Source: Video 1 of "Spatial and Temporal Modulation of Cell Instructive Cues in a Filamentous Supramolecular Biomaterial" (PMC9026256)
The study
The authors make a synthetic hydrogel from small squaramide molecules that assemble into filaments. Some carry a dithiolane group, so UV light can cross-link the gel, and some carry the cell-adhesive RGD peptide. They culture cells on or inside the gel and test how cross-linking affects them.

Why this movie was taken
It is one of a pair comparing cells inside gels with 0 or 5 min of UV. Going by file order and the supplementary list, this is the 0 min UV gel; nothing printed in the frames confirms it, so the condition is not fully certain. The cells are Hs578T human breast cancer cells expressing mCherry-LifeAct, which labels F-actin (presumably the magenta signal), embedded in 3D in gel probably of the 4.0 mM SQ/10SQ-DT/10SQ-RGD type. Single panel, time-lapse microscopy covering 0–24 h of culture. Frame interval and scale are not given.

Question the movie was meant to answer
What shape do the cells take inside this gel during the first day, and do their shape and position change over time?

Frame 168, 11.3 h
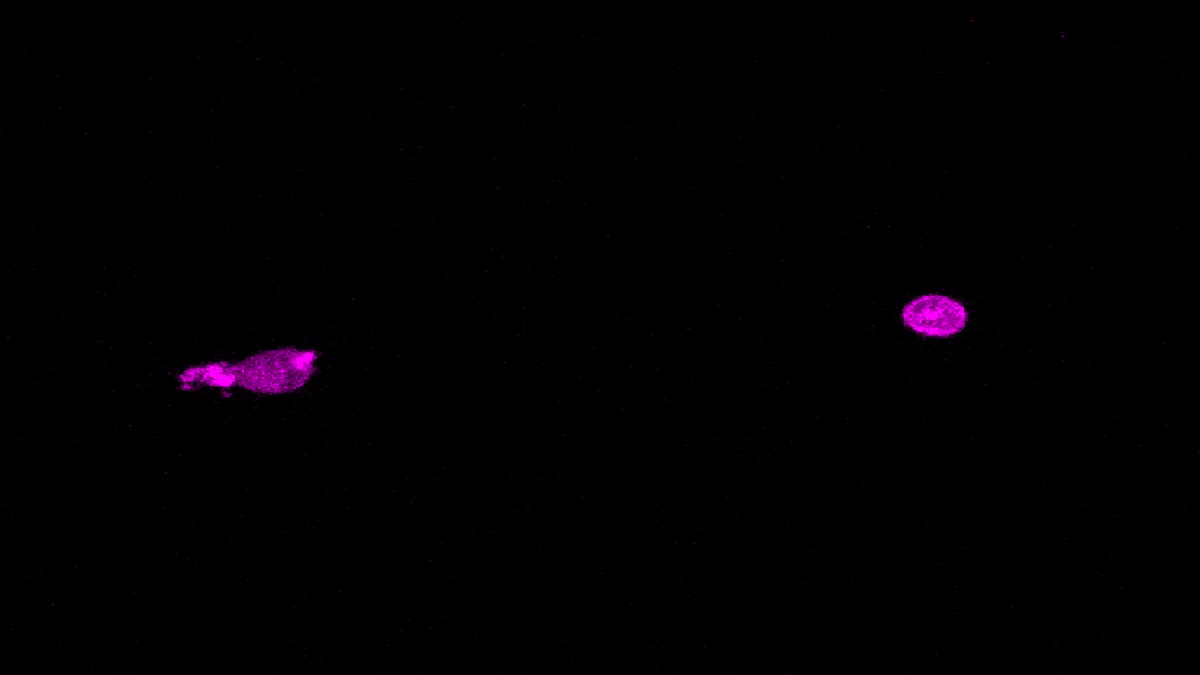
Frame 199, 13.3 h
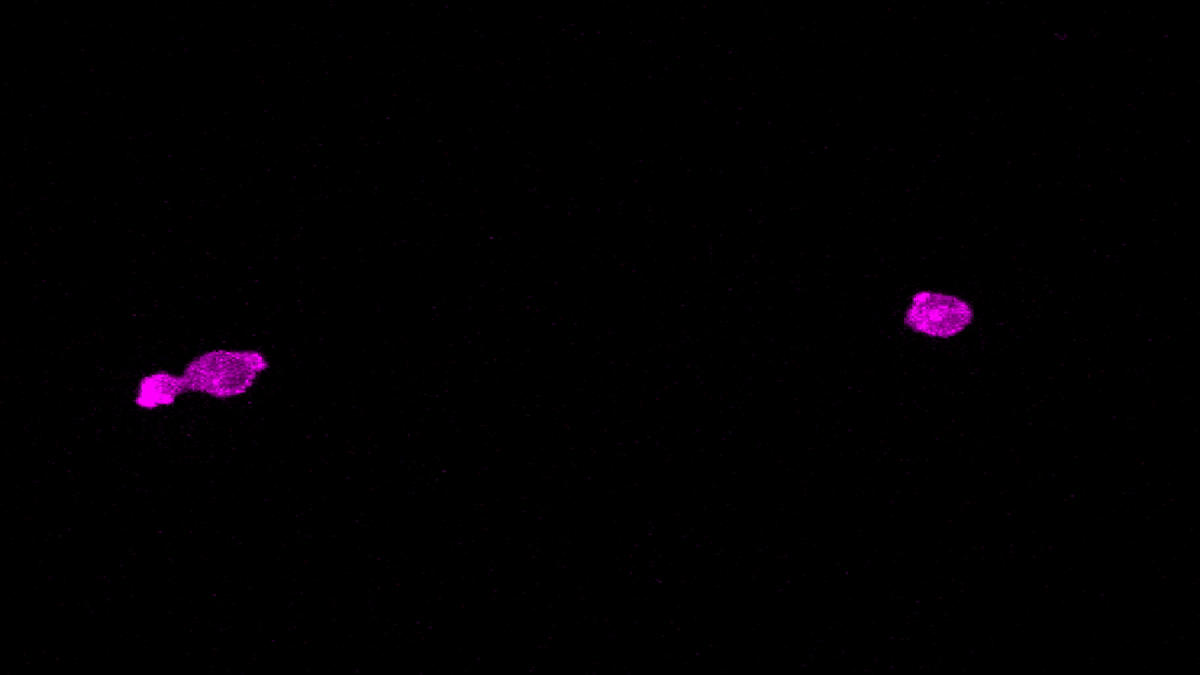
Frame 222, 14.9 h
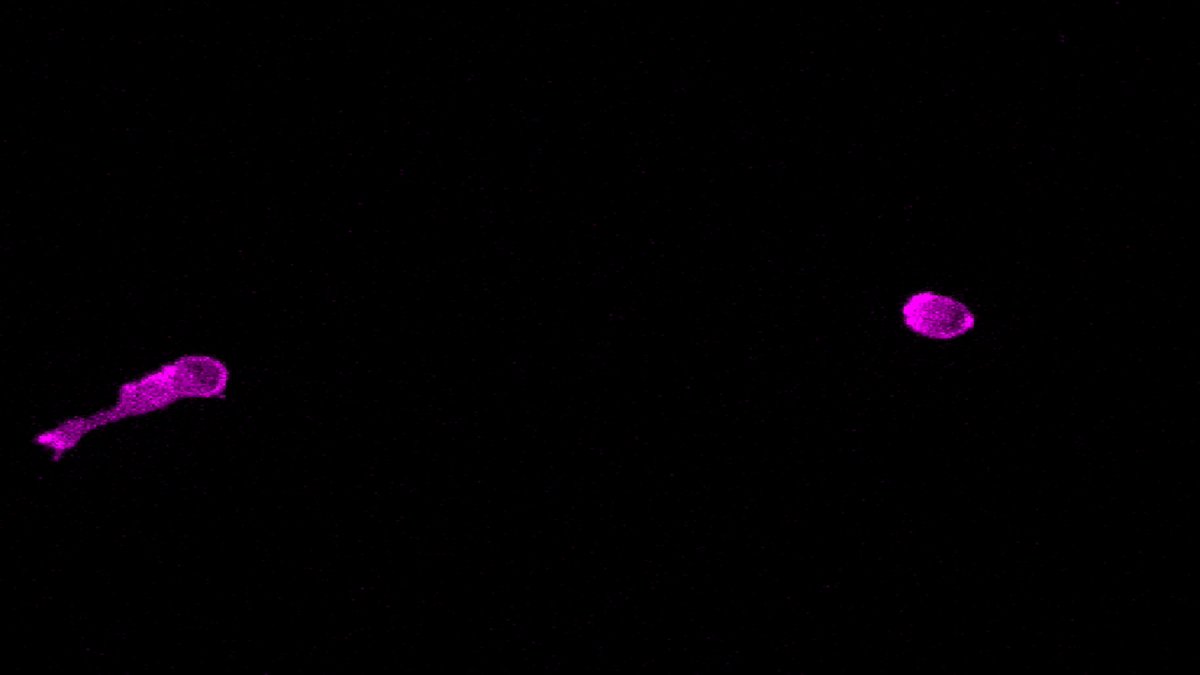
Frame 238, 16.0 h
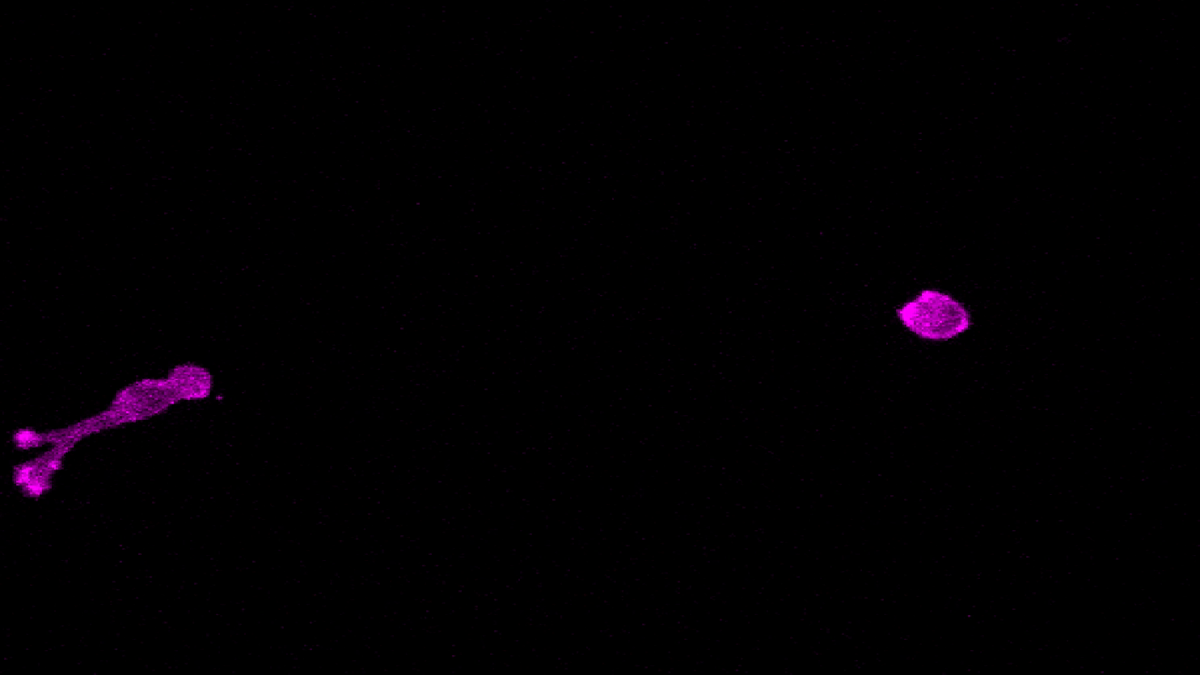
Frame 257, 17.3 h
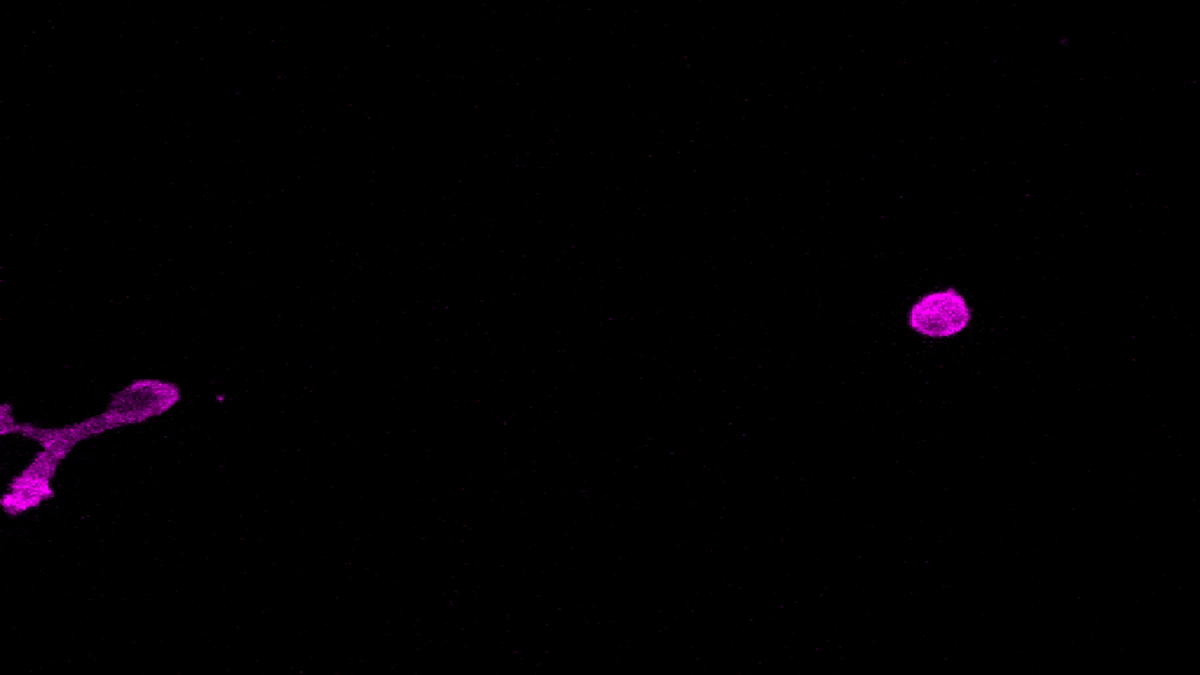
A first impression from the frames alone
The cell's narrowing seems to stay at one fixed place in the gel while its contents pass through, like a pre-existing gate. Seen: the stalk at 13.0-13.3 h and the waist at 15.7-16.4 h lie, by eye on the contact sheets, at nearly the same place in the field. Meanwhile the front goes far ahead, the rear bulb empties and the dim oval crosses. The detached remnant stays put from 16 to 20 h, so drift is unlikely. Known: a contraction ring made by the cell tends to travel with the cell, whereas a pore in the matrix stays put. Inference: the gel, expected to be uniform on the cell scale, may contain a discrete stiff or narrow spot that shapes the cell. The notes describe the waist but do not test whether it is fixed in the gel.

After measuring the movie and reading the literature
Cell's waist stays put while its contents pass
In a soft gel, one cancer cell drained through a waist that stayed at one spot in the image for about two hours, but an earlier thin stalk moved and both spots later widened, so a tunnel made by the cell itself is more likely than a gate already in the gel.

First, the limits. Neither the gel nor myosin was imaged, so no test here can show whether a pore, a cell-made wall or a contractile ring sits at the waist. Complete passage is seen in one cell, and in none of four other cells examined in three further movies.

In that cell, a protrusion with a bright front lobe goes ahead and the body follows. The first reader proposed that the stalk at 13.0-13.3 h and the waist at 15.7-16.4 h mark one fixed gate.

The waist half holds. In distinct frames, the narrowest point between rear bulb and forward swelling lies at x=169-175 from 14.4 to 16.3 h, except one frame at 178-181 and one miss, while the rear edge retracts from 236 to 206. Projected area behind x=173 falls from 2804 to 46 px, and a dim oval, presumably the nucleus, crosses. A remnant is still within 3 px at 15.5-17.6 h but is contaminated earlier and shifts at the final retraction.

The stalk half fails. Its minimum sits at x=198-203, then 177-182, then runs to 91-112 by 14.2 h, with none at the waist position at 13.6-14.2 h. The places also yield: x=200 opens from 12-16 px to 48-51, x=182 from 15-18 to 40. Nor is the waist special, since the front tube and forward swelling are fixed too.

The likeliest cause, by inference, is a tunnel the cell moulded, with the waist as the step between old and new chambers. The paper reports protrusions followed by channels in this 48% plastic gel and shows cavities left behind; Wisdom and colleagues showed lasting cell-opened channels in another plastic gel. One si_005 cell leaves a chamber in part and returns to it, which fits but does not prove this.

Evidence against should be weighed. The waist re-narrows as the rear drains. LifeAct there is transiently above the bulb and later above the forward swelling, though below the bulb then, so contraction stays open. Necks in two other cells spread along the protrusion instead of holding one spot. A soft pre-existing obstruction is not excluded, because the body did pause just behind the waist.

What is left as new is a single-cell time course of drainage past a stationary waist. It is a modest example of known channel-making, not evidence of a gate in the gel.

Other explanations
1. Pre-existing weak, stiff or narrow spot in the gel (about 10%). For: stalk within 2-13 px at 13.0-13.3 h; the body stops with its widest point at x=199-209 for 13.9-15.1 h, just behind the waist. Against: the minimum was elsewhere before and after, no minimum at the spot at 13.6-14.2 h, and the spot held a 23-30 px lobe and later opened to 33-39 px. A rigid gate is excluded; a dilatable one is not.
2. Actomyosin contraction held in place (about 15%). For: narrowing with time; mean LifeAct at the waist is higher than in the bulb 10 px behind in f208, f215 and f220 (175-184 against 157-162), and at f235-241 it exceeds the forward swelling (116-122 against 91-102). Against: at f231-241 it is below the bulb 10 px behind (134-135), and there is no consistent edge peak. 10 um z steps and maximum projection could hide a ring. Untested for myosin.
3. Projection of a bend or of two lobes (about 10%, with other causes). z is collapsed; this could exaggerate the waist but does not by itself explain drainage past a fixed point.
4. Drift: unlikely at 15.5-17.6 h, not tested earlier. Held frames were removed.

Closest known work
Nearest: PMC6175826 (passages opened): cancer cells in plastic nanoporous gels open channels with protrusions, migrate through and leave lasting, densified channels. Same proposed mechanism; different gel and cells (MDA-MB-231).
PMC9026256 (source, passages and figures opened): same gel and cells, channels and cavities shown.
PMC11338266 (passages opened): cells cross a fabricated constriction between two chambers; same dumbbell geometry.
PMC7480866: search abstract only.
Left as new: only the time course of one cell draining past a stationary waist, not found in the passages read.

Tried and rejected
The statement that a fixed neck recurs in 2 of 2 other movies was based on kymographs read by eye; a check shows those necks spread along the protrusion, so it is withdrawn. The statement that LifeAct is not raised at the waist was too strong: a check is mixed. In a check the si_005 share swings of 0.14-0.87 could come from an axis sign flip on a diagonal cell, so a check repeated it with a fixed axis; its debris check found no usable spot, so drift in si_005 is untested. The first crop cut off the cell; a check ran out of memory and was repeated as a check. The dim-oval tracker jumps to stalk or fork in several frames. f267 is a segmentation failure.

